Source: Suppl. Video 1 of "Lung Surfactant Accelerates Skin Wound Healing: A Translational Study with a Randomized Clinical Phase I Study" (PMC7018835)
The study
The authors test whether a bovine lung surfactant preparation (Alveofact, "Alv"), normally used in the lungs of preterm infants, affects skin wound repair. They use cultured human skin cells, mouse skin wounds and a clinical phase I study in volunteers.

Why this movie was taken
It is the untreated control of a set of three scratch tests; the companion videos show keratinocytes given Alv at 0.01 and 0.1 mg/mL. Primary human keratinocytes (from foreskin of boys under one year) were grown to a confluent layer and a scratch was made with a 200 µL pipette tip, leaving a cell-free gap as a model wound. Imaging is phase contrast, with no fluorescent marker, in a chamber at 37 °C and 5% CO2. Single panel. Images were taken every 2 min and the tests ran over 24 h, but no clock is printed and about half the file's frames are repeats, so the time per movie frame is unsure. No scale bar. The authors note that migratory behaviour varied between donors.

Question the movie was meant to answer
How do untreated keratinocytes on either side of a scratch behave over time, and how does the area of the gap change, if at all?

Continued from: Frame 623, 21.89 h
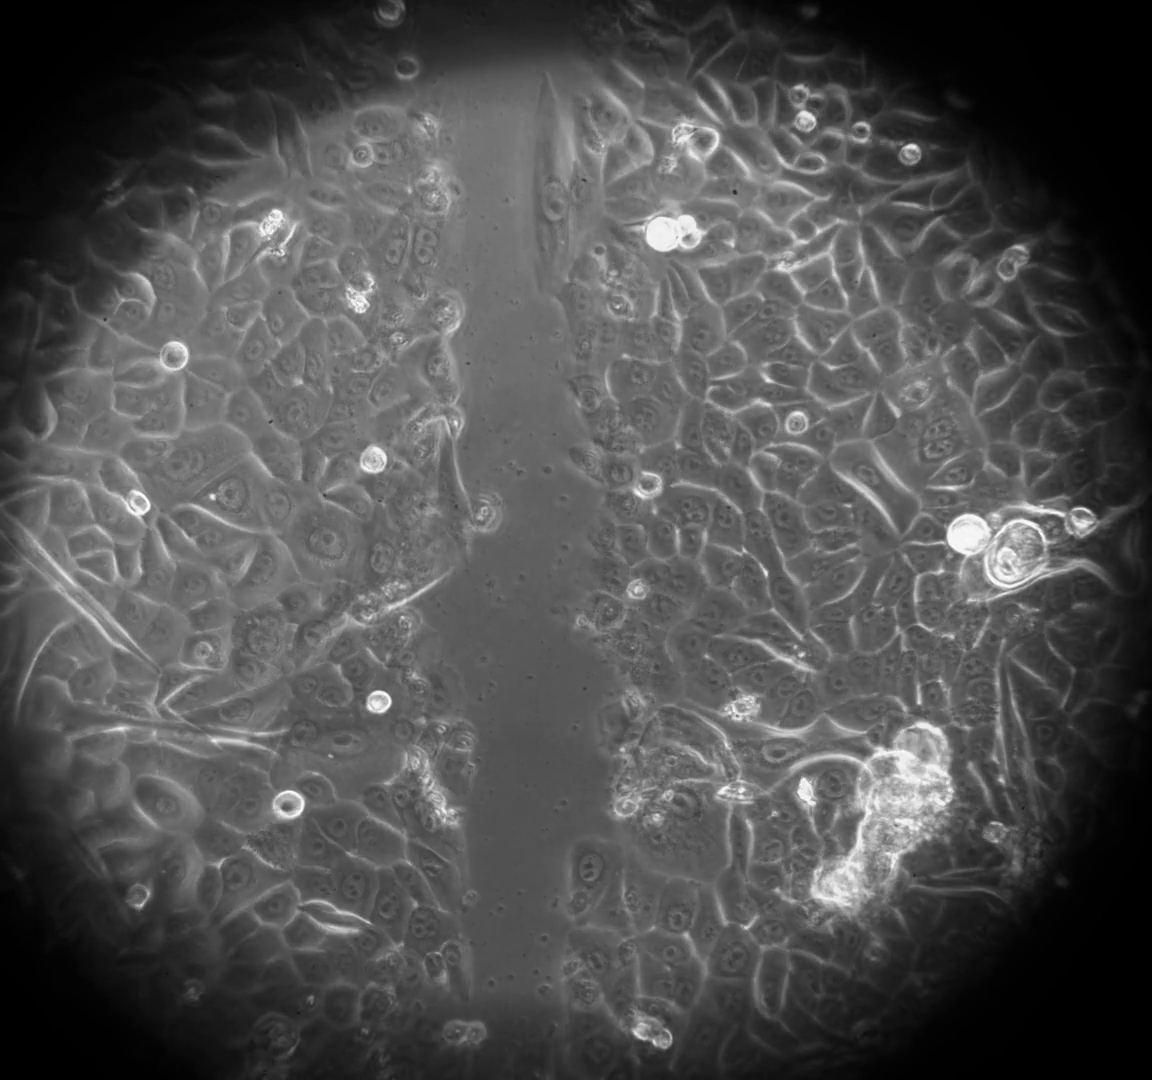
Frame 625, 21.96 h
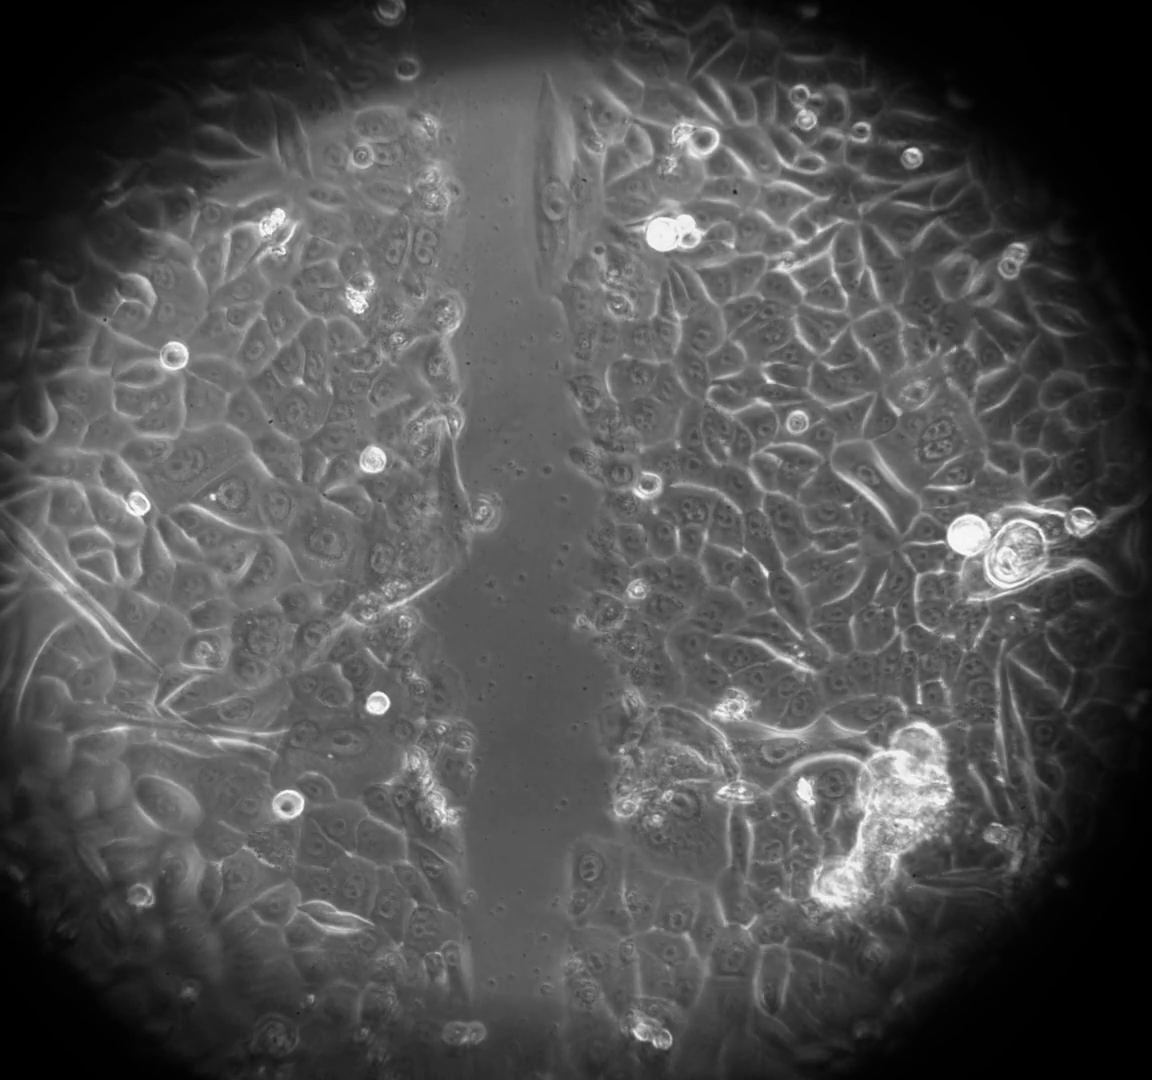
The sheet keeps turning over single cells behind stationary margins. Near the narrowed end, a cell a few rows back, next to a granular body, changes from an open, curved outline to a clean, bright ring, probably because cortical actomyosin is rounding it for mitosis. It has not cleaved, so loosening from the substrate remains possible. Far behind the same margin, the two-lobed cell now has rounder lobes with a clearer waist, which supports division, though its daughters have not flattened.

Between the clump and the wound, a granular, bubbled cell reshapes into a brighter, less even body, which fits continued blebbing in a stressed or dying cell. The clump's upper lobe changes only slightly. Many outlines and nuclei look different at once, so a focus change could exaggerate these shifts.

The ring across the gap stays uncleaved, and the edge-lining spindle, compact border cells and isolated gap cell hold, so the wound has not measurably narrowed.

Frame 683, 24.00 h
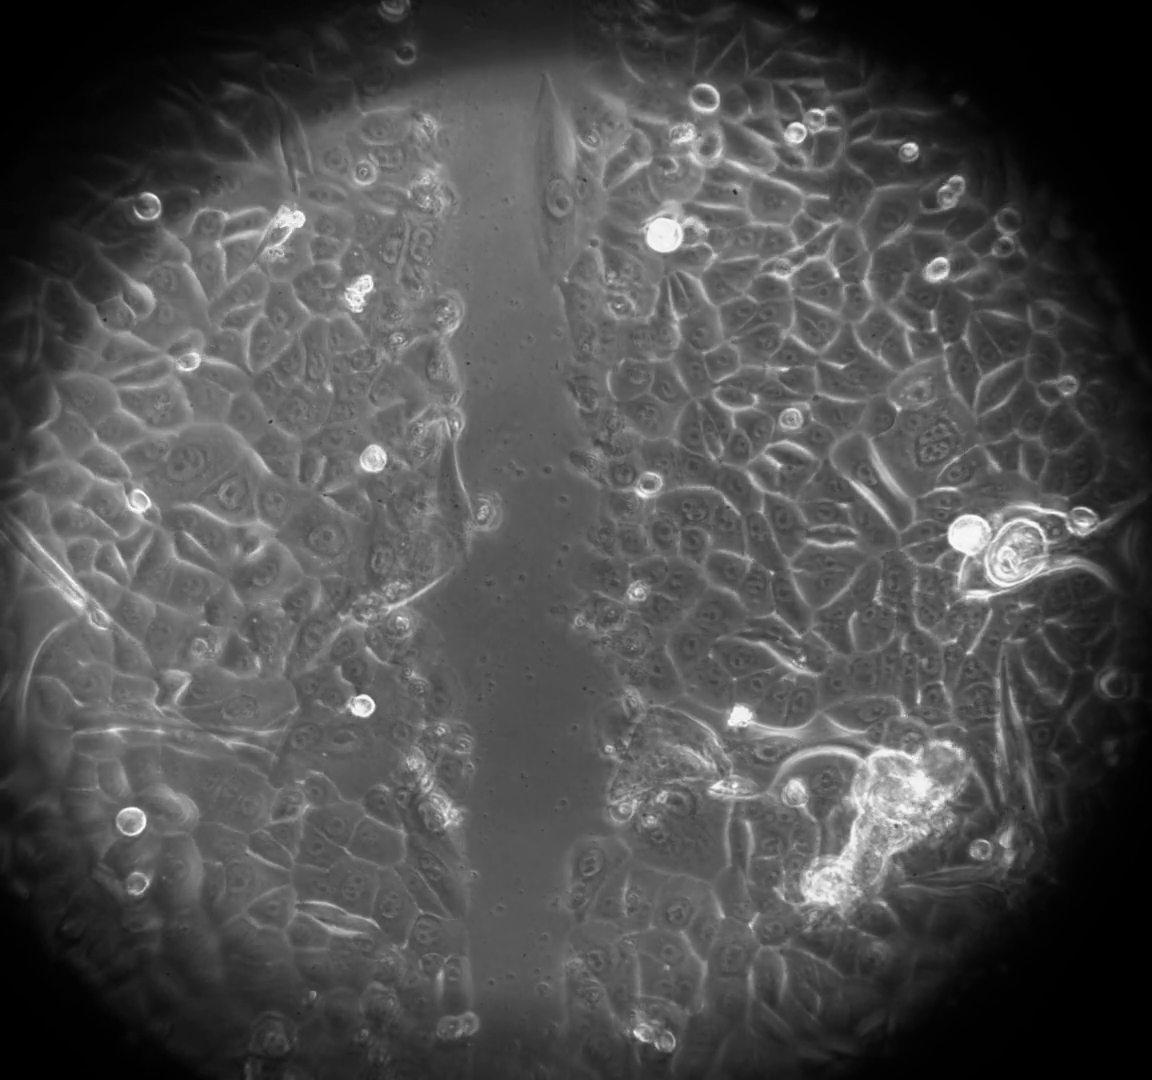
The untreated sheet ends the test still turning over cells behind fixed margins. Far behind one edge, two keratinocytes round up and become two-lobed by about 23.4 h, then partly flatten. Across the gap, two long-standing rings become two-lobed by 22.63 and 22.98 h and then largely re-spread, so prolonged rounding can precede division. The ring near the narrowed end instead opens into a curved outline and dims without visible cleavage, weakening my mitotic reading of it. Another oval ring bends into a bean shape by about 23.0 h and flattens without a clear cleavage, while a round body beside it brightens, either an unequal daughter or a neighbour rounding up.

Near the clump, the bubbled cell condenses into a compact bright knot, fitting apoptosis. The clump's upper lobe swings away from the wound and turns granular, by contraction or degeneration.

The edge-lining spindle, compact border cells and isolated gap cell hold, leaving the wound open with a little over half its original area. Division has mainly repacked the sheet; limited edge migration, perhaps from damaged border cells, probably restricts closure here.

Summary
Keratinocytes close a scratch by extending lamellae from the edge, pulling their bodies forward and drawing in coupled neighbours, while division adds cells behind. Here, compact, probably scratch-damaged cells lined both margins at 0 h, and the gap hardly changed until about 3.5 h. Between 3.5 and about 10.6 h, cells extended lamellae, mainly near one end, and the sheet behind one margin flowed steadily toward the wound, ending about one cell width forward. The sheet behind the other margin moved less. From 10.6 to 15 h this flow slowed to about a third, although thin edges still gained ground, and from 15 to 24 h it nearly stopped. Many compact border cells moved little throughout, so the rows behind closed up on them. One leading cell became a spindle along the edge. Meanwhile the sheet kept renewing itself: cells rounded, became two-lobed and re-spread from 3 h to the end. Some rounded cells re-spread without visible cleavage, some bright bodies were loose cells sliding over the sheet, and a few cells became granular or condensed, probably dying. Proliferation was therefore not enough for closure; edge motility was probably limiting. Recorded time clearly jumps once, at about 3.4 h; later sudden changes in the whole field are mainly in brightness or focus.

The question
The movie answers this. Untreated cells on both sides extend lamellae unevenly, and the gap shrinks but stays open. Its area falls by about 40–50% overall: almost nothing by 3.4 h, roughly a quarter to a third by 10.6 h, a third to a half by 15.3 h, and little more after about 18 h. It narrows by roughly 30% at its widest lower-middle stretch and by more than half toward the ends. The 0 and 10.63 h frames show much of the narrowing; 15.34 h shows more; 19.78 and 24.00 h show the near-plateau. Faint lamellae blur the edge, which is why the figures are ranges. Timing is uncertain, and this is one field from a variable donor population. It cannot show any effect of Alv without the companion movies.

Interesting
1. Closure plateaus while division continues. Crowding behind damaged border cells may not generate enough push, or the edge may lose its motility signals. In mouse scratch wounds, too, proliferation sits in a zone away from the wound and does not set the migration pattern, and basal cells pass immobile obstacles by exchanging neighbours (PMC7723264); here the stuck border rows are largely not passed. I am fairly sure of the pattern, not the cause. Compare scratches with removable-insert gaps, stain with propidium iodide, and block division with mitomycin C while tracking labelled nuclei.

2. A front cell with a broad lamella turns into a spindle along the margin (15.34–24.00 h). It may have lost front–rear polarity toward the gap and aligned with edge tension. The shape change is clear; the mechanism is a guess. Image live actin and phospho-myosin, and cut the edge by laser to measure recoil.

3. A large flat cell far behind one margin holds a cluster of several rounded bodies (visible from about 3 h, clearest at 24.00 h). It may be multinucleated after failed cytokinesis, or vacuolated and differentiating. My confidence is low. Use a DNA dye, involucrin staining and senescence-associated β-galactosidase.

